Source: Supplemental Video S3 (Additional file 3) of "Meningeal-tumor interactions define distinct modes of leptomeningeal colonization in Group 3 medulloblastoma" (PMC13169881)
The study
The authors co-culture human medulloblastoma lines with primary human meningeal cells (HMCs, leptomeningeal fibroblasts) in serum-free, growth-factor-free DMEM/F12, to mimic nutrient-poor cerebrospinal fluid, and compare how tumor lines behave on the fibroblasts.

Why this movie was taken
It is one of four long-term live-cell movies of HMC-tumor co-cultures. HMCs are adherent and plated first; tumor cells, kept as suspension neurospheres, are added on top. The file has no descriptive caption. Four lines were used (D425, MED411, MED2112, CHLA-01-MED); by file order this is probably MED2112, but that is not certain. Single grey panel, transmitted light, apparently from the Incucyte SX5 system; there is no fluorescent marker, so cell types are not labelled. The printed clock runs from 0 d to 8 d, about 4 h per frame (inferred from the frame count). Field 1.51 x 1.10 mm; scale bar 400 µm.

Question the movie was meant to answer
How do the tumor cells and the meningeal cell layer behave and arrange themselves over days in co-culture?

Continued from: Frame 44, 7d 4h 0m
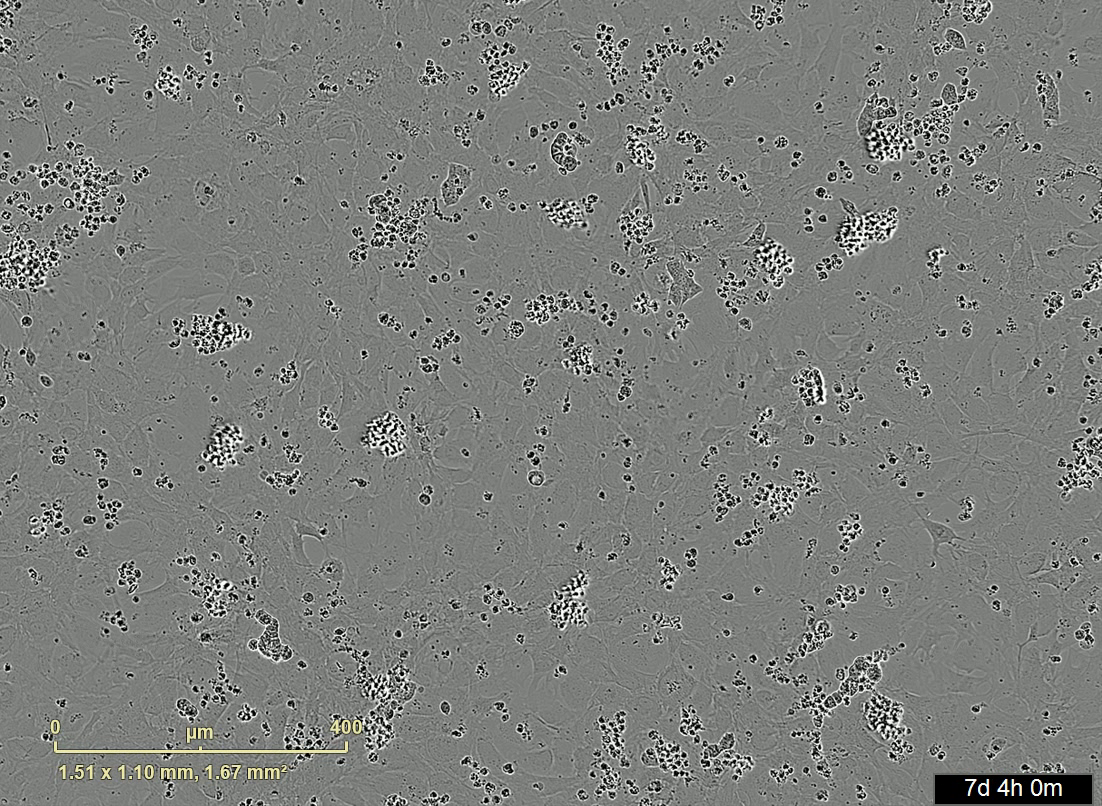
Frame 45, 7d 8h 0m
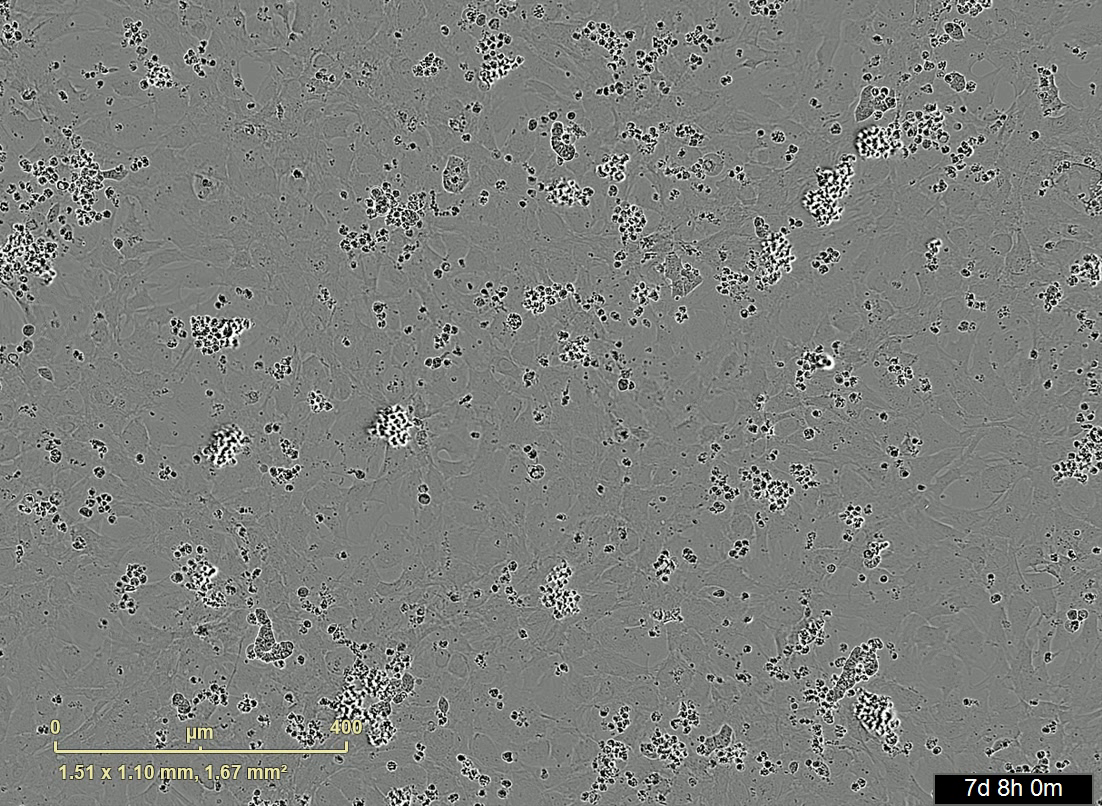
Anchorage in the compact bodies looks reversible rather than steadily strengthening. The patch near the centre keeps its pointed corners and stays spread, but the one above centre loses its angles and becomes a smooth oval, probably as peripheral contacts release and cortical tension rounds it up. Right of centre, a roughly 50 µm cluster loses its smooth, compact edge and opens into separate round cells, another local failure of cohesion.

Several darker, contracted cells seen 4 h ago are no longer distinct: the two slender ones, the spindle beside the large heap and the star-shaped one at lower right. If they are fibroblasts, they probably flattened back into the sheet, since no obvious bare gaps remain; detachment followed by cover from neighbours is possible.

Most loose heaps stay near their places, but the large one swings from lying sideways to upright and shifts about 75 µm as one unit. Its cells therefore still cling to one another more than to the layer, or are simply carried together by medium flow.

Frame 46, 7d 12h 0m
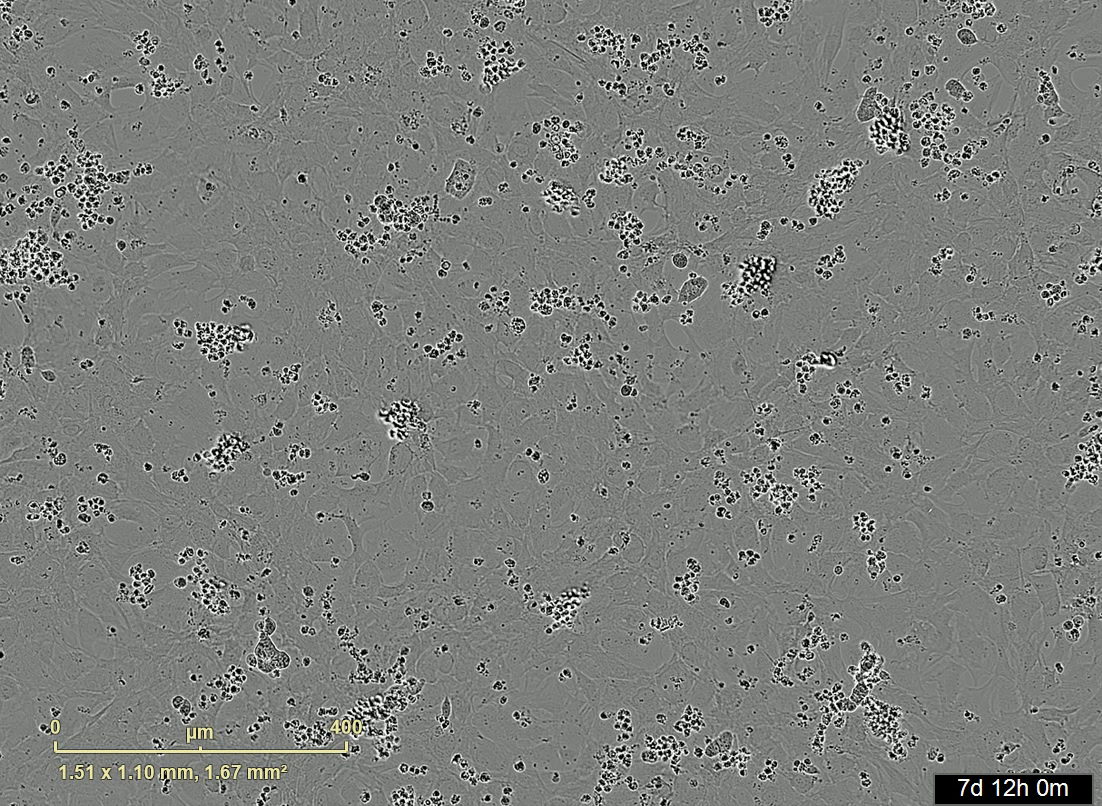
The anchored bodies keep cycling between spreading and contraction, so neither state is an endpoint. Near the centre, the angular patch draws its corners in and becomes a smooth, pointed lens roughly 55 by 30 µm, probably as some contacts with the layer release under cortical tension. A round cell of about 20 µm now lies beside it, perhaps separated from the patch or a rounded fibroblast. The patch above centre does the reverse, regaining straight sides and corners after rounding, which suggests that it has re-anchored.

Cohesion fails elsewhere: the smooth, curved body near the upper centre opens within 4 h into a ring of round cells, and the elongated body at lower right also loosens. Weakened cell-cell adhesion, perhaps through stress or death, remains likely.

Small gaps with smooth edges become distinct near the lens-shaped body, so the fibroblast sheet pulls open locally while remaining largely continuous. Most loose heaps stay near their places, with no widespread displacement.

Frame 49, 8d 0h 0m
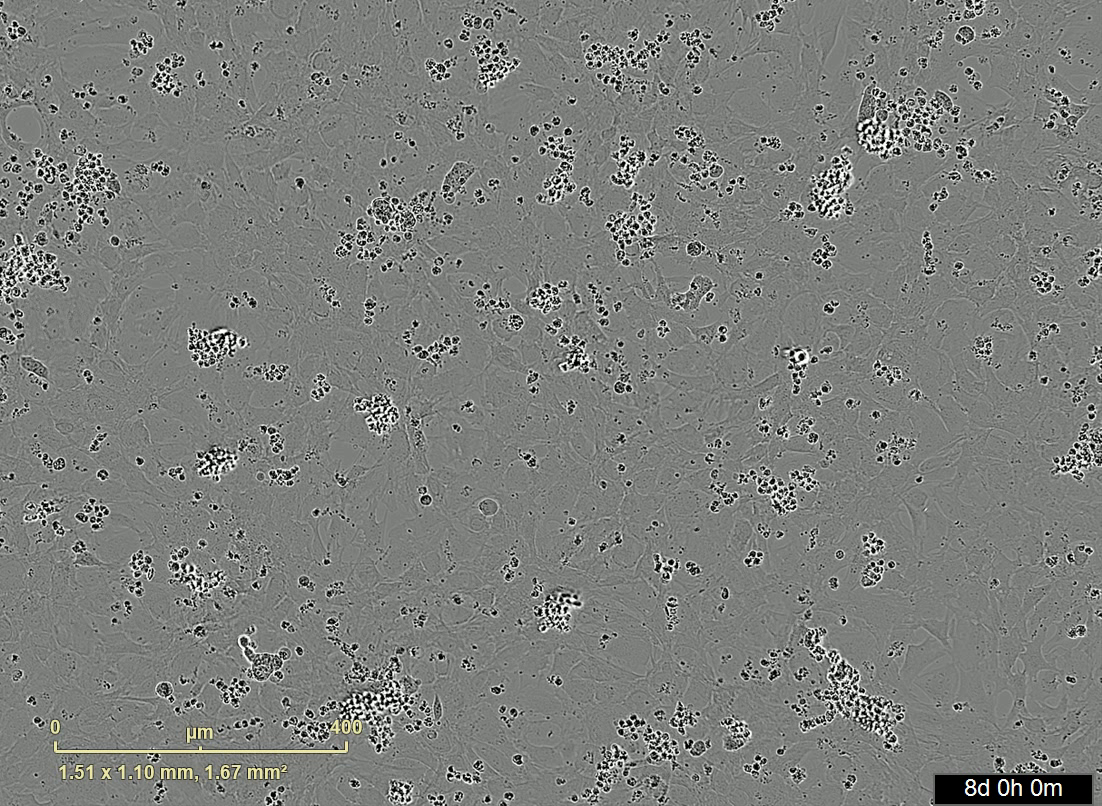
The eight-day co-culture ends with two unequal partners: a mostly continuous, motile fibroblast sheet, and tumor cells resting on it mainly as loose heaps of round cells. Anchored bodies still change shape. Near the centre, the lens-shaped body flattens by 7 d 20 h, then becomes waisted with round cells at its lower end, probably while contacts shift under tension. The tapered upper-right body holds its place beside a heap. The lobed lower-left body instead contracts and is fringed by round cells.

The round cell beside the central body stays round or slightly oval for 12 h, making my rounded-fibroblast suggestion less likely if mitosis was meant. Elsewhere, large, smooth round cells appear and one is gone within 4 h; these could be dividing or dying fibroblasts.

A gap near the centre widens to about 45 µm by 7 d 16 h and is closed by 8 d, while a rounded gap about 50 µm wide opens at upper left within the last 4 h, so the sheet still balances spreading against tension. One heap right of the central body leaves by 7 d 16 h, while most others stay. Round cells cover a steady 17% of the field over these last hours; neither clear tumor growth nor invasion is visible, although viability remains unmeasured.

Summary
Meningeal fibroblasts form an adherent, contractile sheet, while the presumed tumor cells attach mainly to one another. At 0 d the fibroblasts make branching strands with wide gaps. By 16 h they flatten and spread, and by 2 d 20 h they cover most of the dish, although gaps still close and reopen, one at upper left at 8 d. Star-shaped cells, probably contracted fibroblasts, come and go; they are also common at 2 d in two other co-cultures of the study.

The round tumor cells first merge into compact clusters, probably through cell-cell adhesion and cortical tension. From 2 d 8 h some clusters loosen, and by 3 d 4 h most of the largest do, often leaving tight cores beside loose cells. Cores fail too: the central sphere opens between 6 d 0 h and 6 d 4 h. Stress or death is plausible. Loose cells change place together by 5 d 4 h, 6 d 8 h, 6 d 20 h and 7 d 0 h. Other co-cultures of the study are disturbed at these times, twice with the same shift of the whole field, so plate handling and medium flow are the likely cause. A few angular bodies stay anchored. At 8 d most tumor cells lie in loose heaps and scattered groups.

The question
The movie answers this partly. The fibroblasts spread into a mostly continuous, remodelling sheet (0 d against 2 d 20 h). The tumor cells cluster on top, then lose cohesion (2 d 20 h to 4 d 20 h), and end as loose heaps without visible widespread spreading or invasion (6 d 20 h, 8 d). Displacement shows that most are weakly held, while a few compact bodies anchor and at least one round cell is held and pulled by a fibroblast process (3 d 8 h to 3 d 20 h).

Round cells cover about 13-15% of the field from 2 d to 6 d 16 h, then about 18% after the displacements of 6 d 20 h and 7 d 0 h, so cells carried into view explain the rise better than steady growth. In another co-culture of the study, cover climbs steadily from about 15 to 36% over the eight days. Cell identity, viability, proliferation and depth remain unresolved. Without tumor cells or fibroblasts cultured alone, the movie cannot show what either partner causes in the other.

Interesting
1. Clusters separate into tight cores and loose margins (3 d 4 h to 4 d 20 h). Tumor cells may differ, perhaps temporarily, in adhesion, as in colon cancer spheroids that exclude cells lacking adhesion molecules [PMC5773514]. I am fairly sure of the pattern, but not the cause: loose cells may simply be dying. Labelled tumor cells, a caspase or membrane-integrity dye and cadherin staining would test this, as would reaggregating sorted loose cells.

2. A few angular bodies hold while neighbouring heaps leave (6 d 20 h to 7 d 0 h), and they alternate between cornered and rounded shapes until 8 d. This could be a reversible anchored state relevant to leptomeningeal seeding. IGF1 raises adhesion of one medulloblastoma line to matrix and meningeal cells [PMC4891740], so the growth-factor-free medium may keep such anchorage rare. My confidence is moderate for anchorage but low for identity, since some could be contracted fibroblasts. Lineage labels, confocal imaging, integrin blockade, added IGF1 and controlled washing would test it.

3. The sheet closes gaps and persists for eight days without serum. The fibroblasts may sustain themselves through their own matrix and signals, or tumor cells may help. I am confident about persistence, not its source. Fibroblasts cultured alone, with or without tumor-conditioned medium, plus EdU labelling, would separate these.

